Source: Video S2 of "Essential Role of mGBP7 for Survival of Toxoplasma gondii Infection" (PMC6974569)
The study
Guanylate-binding proteins (mGBPs) are GTPases induced by interferon gamma. The authors test what mGBP7 does during infection with the intracellular parasite T. gondii, using knockout mice and cultured cells. Earlier work found family members in cytosolic vesicle-like structures and at the membrane of the parasitophorous vacuole (PV), in which the parasite lives.

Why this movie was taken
To follow two family members in the same living cell. mGBP7-knockout mouse embryonic fibroblasts carry mCherry-mGBP2 (red, left panel) and GFP-mGBP7 (green, right panel); both panels show the same field. Cells were treated overnight with interferon gamma, then infected. Filming at 37°C starts about 30 min after infection. Frames are maximum projections of confocal z-stacks, deconvolved. The printed clock runs from 0:00:00 to 3:57:30, about 48 s per frame if read as h:mm:ss; the caption says a stack every 5 to 10 s. Scale bar 10 µm. It is unclear whether the parasites are themselves labelled: a related figure legend says mCherry-expressing, this caption does not.

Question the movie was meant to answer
Where is each protein over time in an infected cell, and how do their positions and timing at PVs compare?

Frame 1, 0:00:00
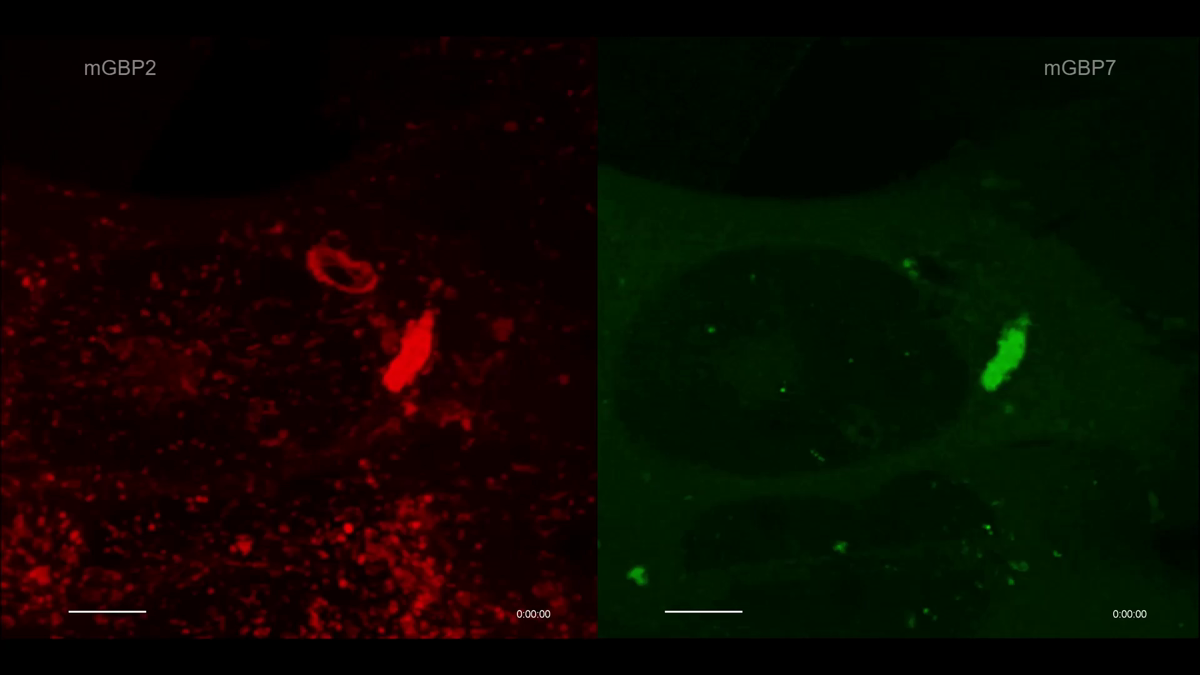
These fibroblasts have been primed by interferon gamma to attack *Toxoplasma*, which shelters in a vacuole (PV) whose membrane normally keeps it apart from the host cytosol. In earlier work, IRG and GBP GTPases gathered on that membrane, and GBPs could help break it and reach the parasite. The experiment asks whether mGBP7 and mGBP2 arrive together and end up in the same place.

About 30 minutes after infection, the central cell already has two targets in different states beside a large oval that excludes mGBP7, probably its nucleus. At one, mGBP2 forms a hollow shell, as expected for a coated PV membrane. mGBP7 shows only a few spots at one end, and its cytosolic haze is dimmer inside, so this vacuole probably still excludes cytosol. At the other, both proteins fill a solid, parasite-sized body. They may have entered an opened vacuole or the parasite itself, though a projection cannot exclude a densely coated, collapsed vacuole, and how it arose predates filming. The hollow shell argues against a strong mCherry label in that parasite.

Away from the targets, mGBP2 sits mostly in many vesicle-like puncta, whereas mGBP7 is diffuse with few puncta, so the two reserves differ. One frame cannot establish the order of arrival.

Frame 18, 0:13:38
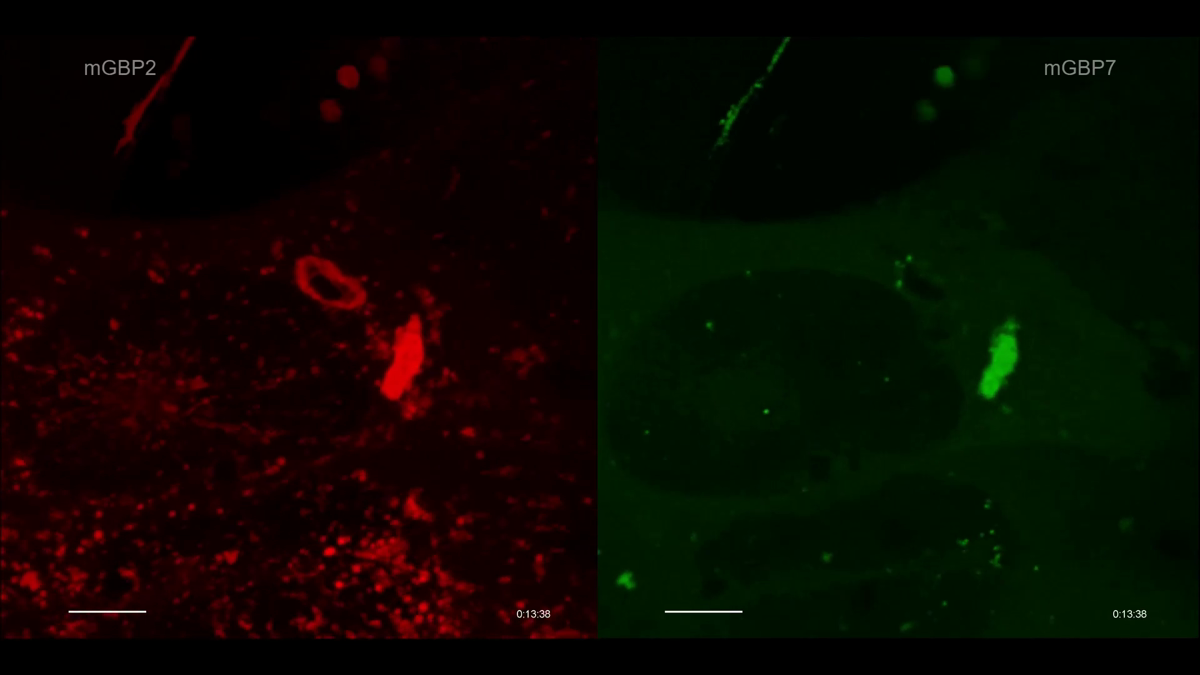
Neither vacuole changes state in nearly 14 minutes. mGBP2 still coats one as a hollow shell, while mGBP7 stays in a few spots at one end and its haze remains dim inside, so that vacuole has probably not opened to the cytosol. An mGBP2 coat can therefore persist this long without mGBP7 building a matching coat. The other target keeps both proteins throughout its body, so whatever let them accumulate there gives a lasting state, not a brief pulse.

The mGBP2 puncta keep rearranging, and some now line up in rows, suggesting vesicles moving along cytoskeletal tracks. They do not visibly enlarge either deposit.

Outside this cell, a very thin neighbouring cell, faintly positive for both proteins from the start, has its margin in the gap. Mostly between 5 and 11 minutes, material rich in both proteins runs about 15 µm along that existing margin, with mGBP7 in spots. The margin is probably folding or ruffling rather than sending out a new process. Rounded bodies appearing there by the end, also positive for both proteins, may be blebs or cell fragments; nothing identifies them as parasites.

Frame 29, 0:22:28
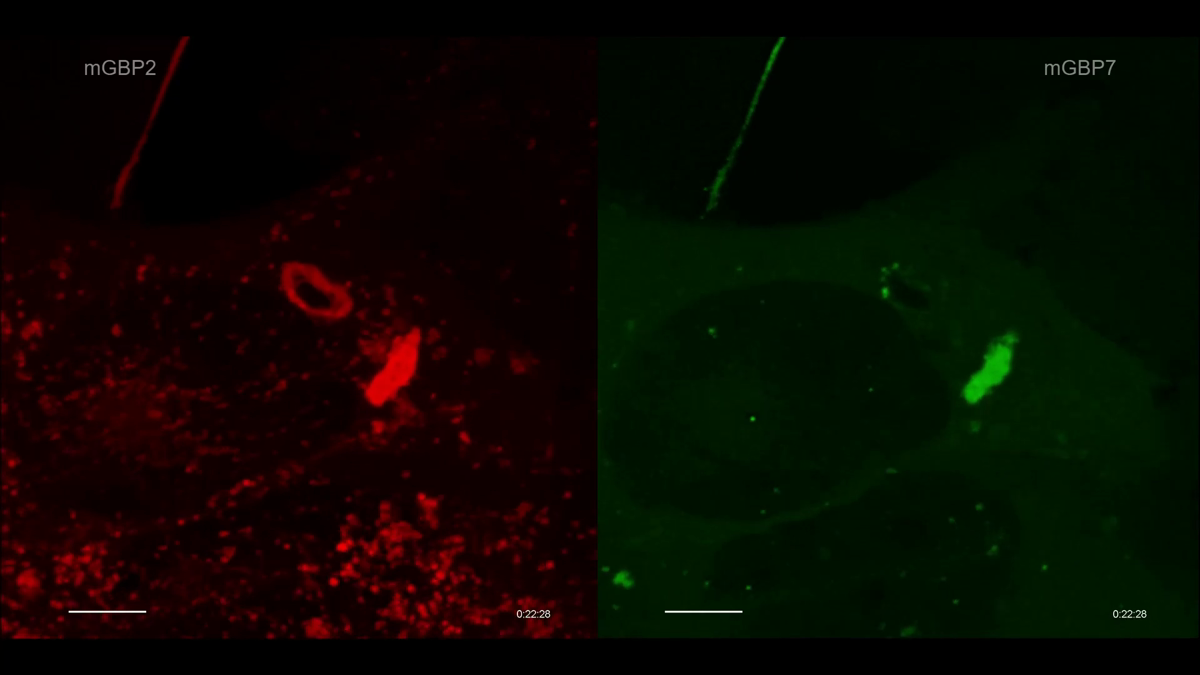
The two vacuoles hold their separate states to 22 minutes, so the mGBP2 coat on the hollow one is neither maturing into a solid deposit nor drawing in a full mGBP7 coat. Its mGBP7 spots stay at the same end while the vacuole shifts about 2 µm, so they are probably attached to it or to something moving with it. mGBP7 haze is still dim inside, giving no sign of opening. The solid target also shifts and tilts without losing either protein; the nucleus edge moves the same way, suggesting the cytoplasm carries both.

Below, beside another nucleus-like oval, a cluster of mGBP7 spots thins to a few while mGBP2 vesicles remain crowded there, more evidence that the two reserves are controlled separately.

The bright part of the neighbour's margin straightens and lengthens until its tip reaches this cell's edge, its mGBP7 clumps becoming more even. The rounded bodies vanish within two minutes, consistent with loose fragments drifting away.

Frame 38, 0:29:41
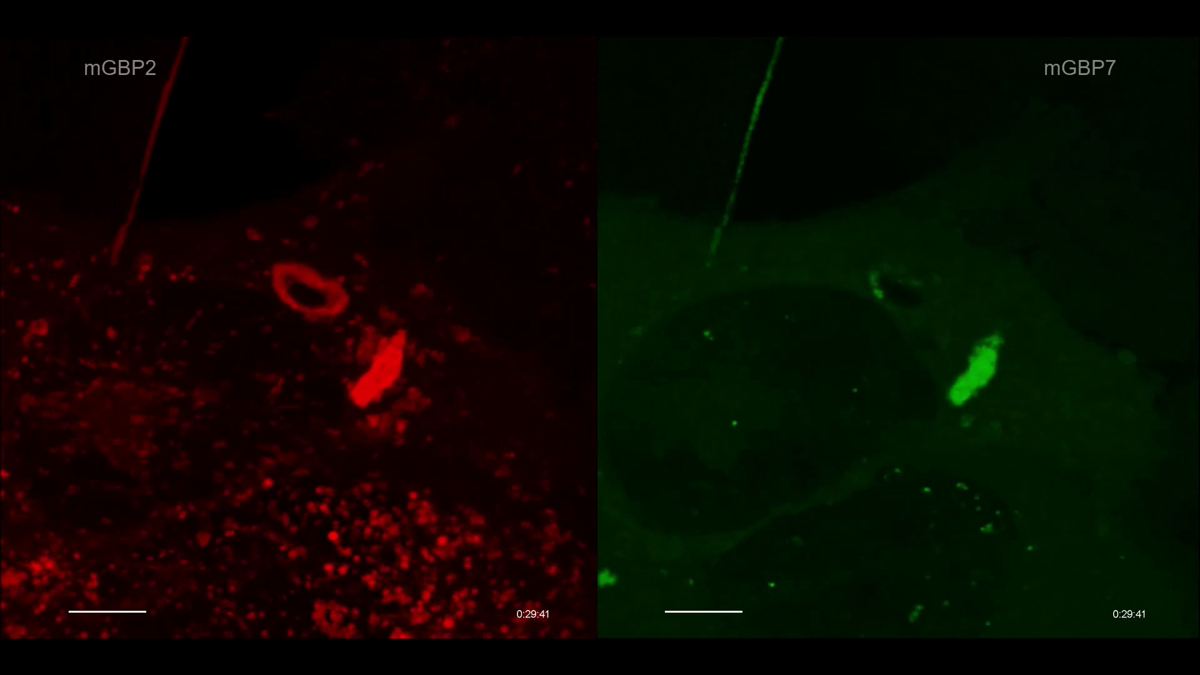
The two vacuoles stay in their separate states to almost 30 minutes. mGBP2 still outlines the hollow one, and mGBP7 haze remains dim inside, so there is still no sign that its contents have become accessible. The mGBP7 spots at its end now look more like a short arc hugging the mGBP2 shell. This may be an early patch of membrane coat, but it is too small and recent to call spreading. Both targets again drift slightly with the nucleus edge.

Around the solid target, mGBP2 vesicles crowd both flanks with almost no matching mGBP7, yet the deposit does not visibly grow. Local vesicle supply alone therefore does not show active delivery. Beside the lower nucleus-like oval, mGBP7 spots become more numerous again, so their earlier thinning was probably turnover or movement rather than lasting loss.

The bright part of the neighbour's margin lengthens about 7 µm, mostly before 27 minutes, until it overlaps this cell's edge. It thins and dims, consistent with stretching its existing contents; overlap in projection does not establish contact.

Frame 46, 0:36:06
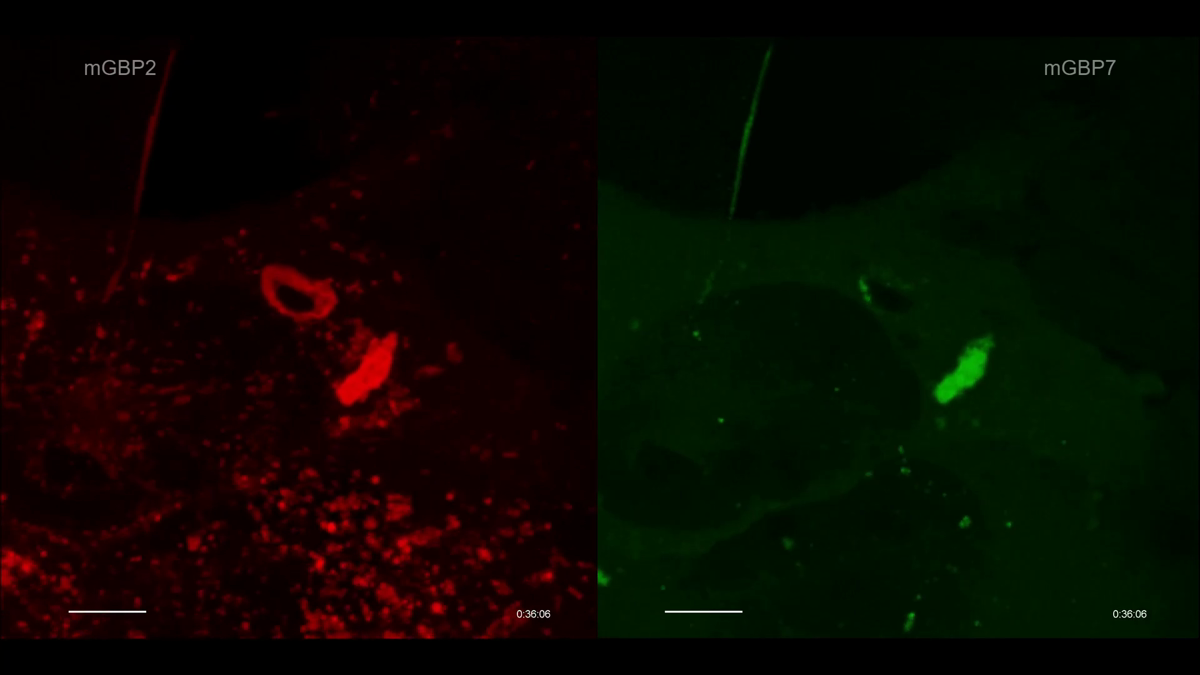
The hollow vacuole is slowly rounding up while its coat keeps the same plan. At 36 minutes mGBP2 still surrounds it, but its short axis has widened from about 5.8 to 6.2 µm since the last note with no gain in length, so the membrane is probably swelling or relaxing rather than only drifting. mGBP7 stays in a short arc at the same end, and its haze remains dim inside. The arc has not lengthened, so it is not the start of a fast-spreading coat. The mGBP2 shell becomes more angular, with a knob at the end facing the solid target; local deformation or an adjoining vesicle could explain this, and the lumen stays dark. The solid target keeps both proteins while shifting about 2 µm with the nearby cytoplasm, and mGBP2 vesicles regroup beside it without visibly enlarging it.

Within the large nucleus-like oval, a patch low in both proteins becomes clearer from about 32 minutes. It could be an uncoated vacuole overlapping the nucleus or a change in cell thickness; nothing identifies a parasite there.

The bright neighbour margin advances about 5 µm over this cell. Its overlapping tip fades, with mGBP7 reduced to a few spots, probably because the tip is thinning or leaving the imaged depth.

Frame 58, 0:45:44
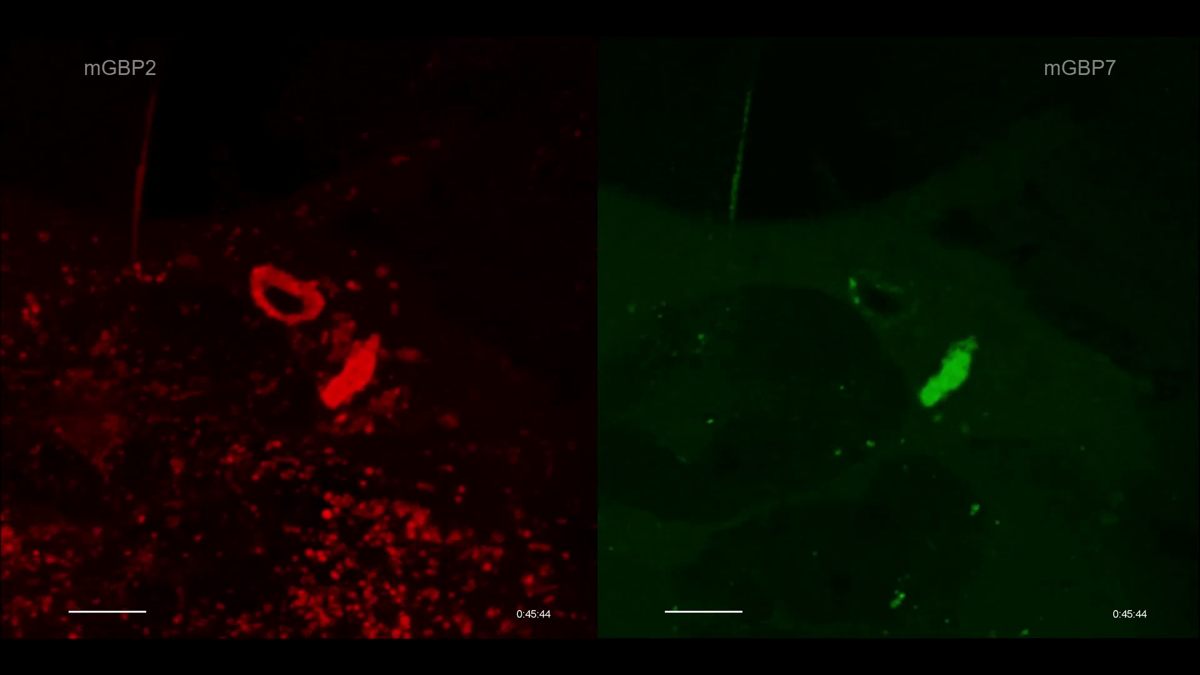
The hollow vacuole has begun to gain coat. mGBP2 on its rim brightens by about a sixth, mostly after 0:40, while the solid target's mGBP2 does not rise, so more mGBP2 is joining this membrane rather than the whole image brightening. mGBP7 is still strongest at the same end, but from about 0:43 faint grains appear farther around the rim and the total on the vacuole starts to climb. Both lumens of signal, mGBP2 and mGBP7, stay dark inside, so the barrier probably still holds. The shell becomes a smoother oval and its knob shrinks to a small spur, so that deformation or vesicle contact was temporary. The solid target keeps both proteins, and the two drift about 2 µm with the nucleus edge.

The patch low in both proteins over the large nucleus-like oval fades by about 43 minutes, favouring a passing change in cell thickness over a stable uncoated vacuole, though a vacuole could have moved out of depth.

The bright neighbour margin loses nearly all its overlap with this cell. mGBP7 briefly lights that segment again near 39 minutes before both proteins fade, consistent with the tip shifting in depth, then retracting or leaving the imaged volume.

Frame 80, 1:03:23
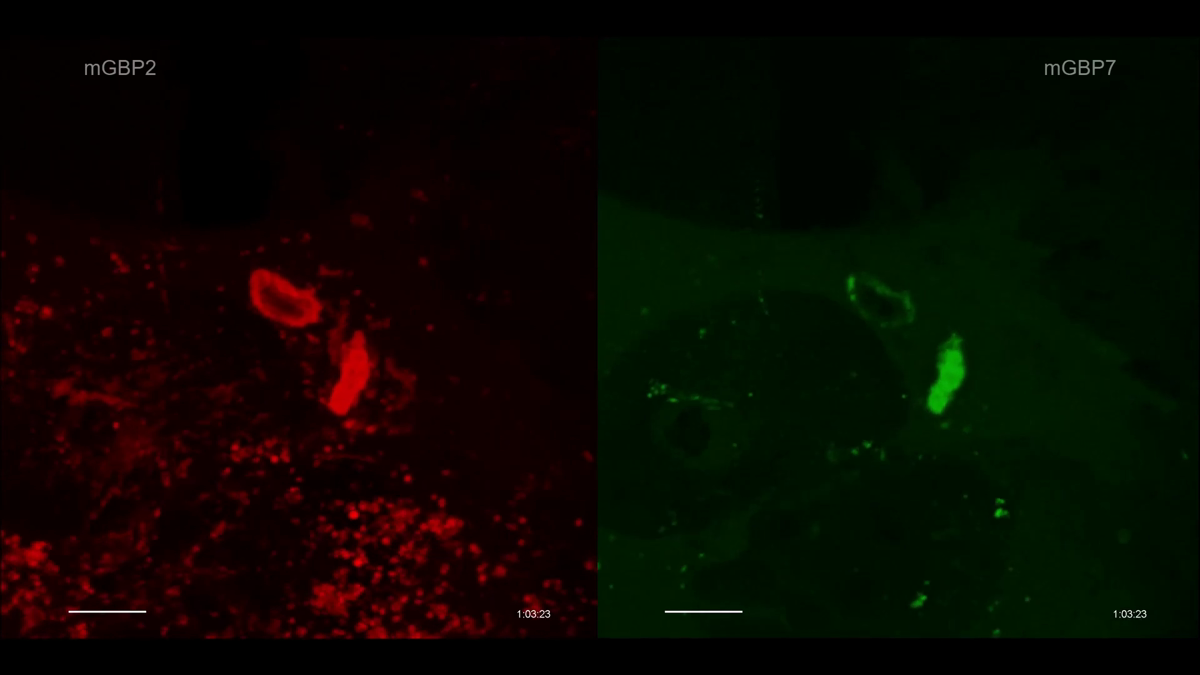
The hollow vacuole changes abruptly. Until about 0:54 mGBP2 keeps building on the rim and mGBP7 spreads from its first end around to the opposite one, while the vacuole becomes shorter and rounder, near 9.9 by 6.4 µm. Then, within about two minutes from 0:55 to 0:57, mGBP2 fills the dark lumen to about three times its cytosolic haze, and the fill persists. In other live imaging, mGBP2-coated vacuoles rounded up, broke, and let mGBP2 onto the parasite (PMC4786432), and this order fits that. mGBP7 haze in the lumen stays below the cytosol, so free entry of cytosol is not shown. The solid target starts turning at the same moment, so coat above or below the lumen may instead have moved into the imaged depth, although the vacuole's outline barely changes.

Over the large nucleus-like oval, two small areas low in mGBP7 open by 0:47, join by 0:55 and reach about 5 µm across, as fusing or swelling vacuoles might. mGBP7 spots dot an mGBP2 streak beside them from about 0:51, and both proteins brighten there after 0:58 into a row by 1:03. The bright neighbour margin almost disappears, leaving scattered mGBP7 spots.

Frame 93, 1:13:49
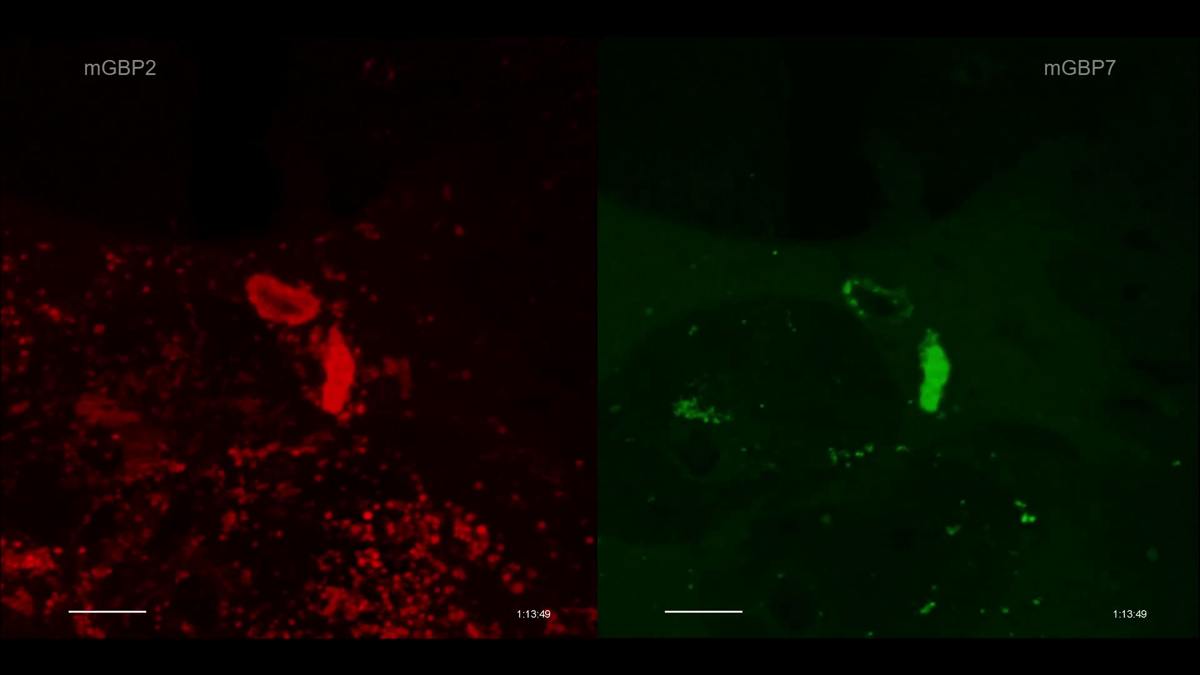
The filled state of the hollow vacuole holds. mGBP2 over the lumen stays almost level, while the rim loses nearly a tenth of its mGBP2 and the outline shrinks slightly; the solid target's mGBP2 is steady meanwhile, so bleaching alone does not explain it. The weaker contrast therefore comes mostly from coat leaving or tilting at the rim, not from continued inward flow. mGBP7 remains a beaded rim, heaviest at its original end, around a dark centre, and its total hardly rises. The two proteins therefore still differ here, and general leakage of cytosol into the vacuole is not shown.

The solid target turns more upright and keeps both proteins, and the two targets come about 1 µm closer.

Over the large nucleus-like oval, the mGBP7 row thickens into a compact cluster on the mGBP2 patch, so both proteins are gathering on one compartment. It shifts about 2 µm with the rounded low-mGBP7 area but does not enclose it, so this possible vacuole remains uncoated. Below, mGBP2 vesicles join into a line with mGBP7 spots along it, so the two reserves are not wholly separate, at least in projection.

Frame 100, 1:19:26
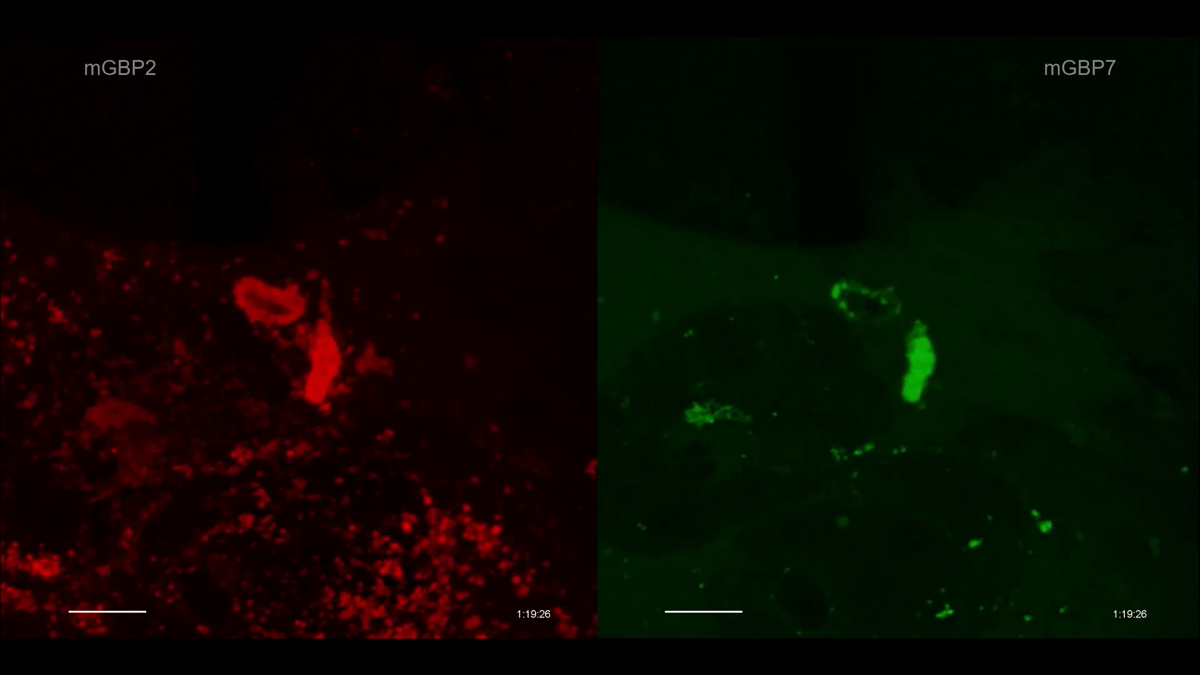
MGBP7 starts a second wave of gathering on the hollow vacuole. Its total there rises by roughly 40% in under six minutes as beads brighten around the rim, while mGBP2 and the filled lumen stay level, so mGBP7 is now the protein being recruited. The mGBP2 fill has lasted more than 20 minutes without reversing, so it was a rapid, lasting change. mGBP7 still leaves a dark centre. The solid target keeps both proteins.

mGBP2 puncta line up from the solid target's tip past the neighbouring vacuole, and a cluster gathers on its other flank, both nearly free of mGBP7. They could be vesicles on a track, but neither deposit visibly grows from them.

Both targets drift about 2 µm one way, closing to about 9 µm apart, while the lower mGBP2 cluster and its mGBP7 spots move the other. Stage drift cannot explain that; the cytoplasm is probably shearing, or two overlapping cells are moving apart.

Over the large nucleus-like oval, the rounded low-mGBP7 area shrinks after about 77 minutes without gaining a coat, which weakens the uncoated-vacuole reading, although it may have left the imaged depth. The mGBP7 cluster beside it persists over a now more compact mGBP2 patch.

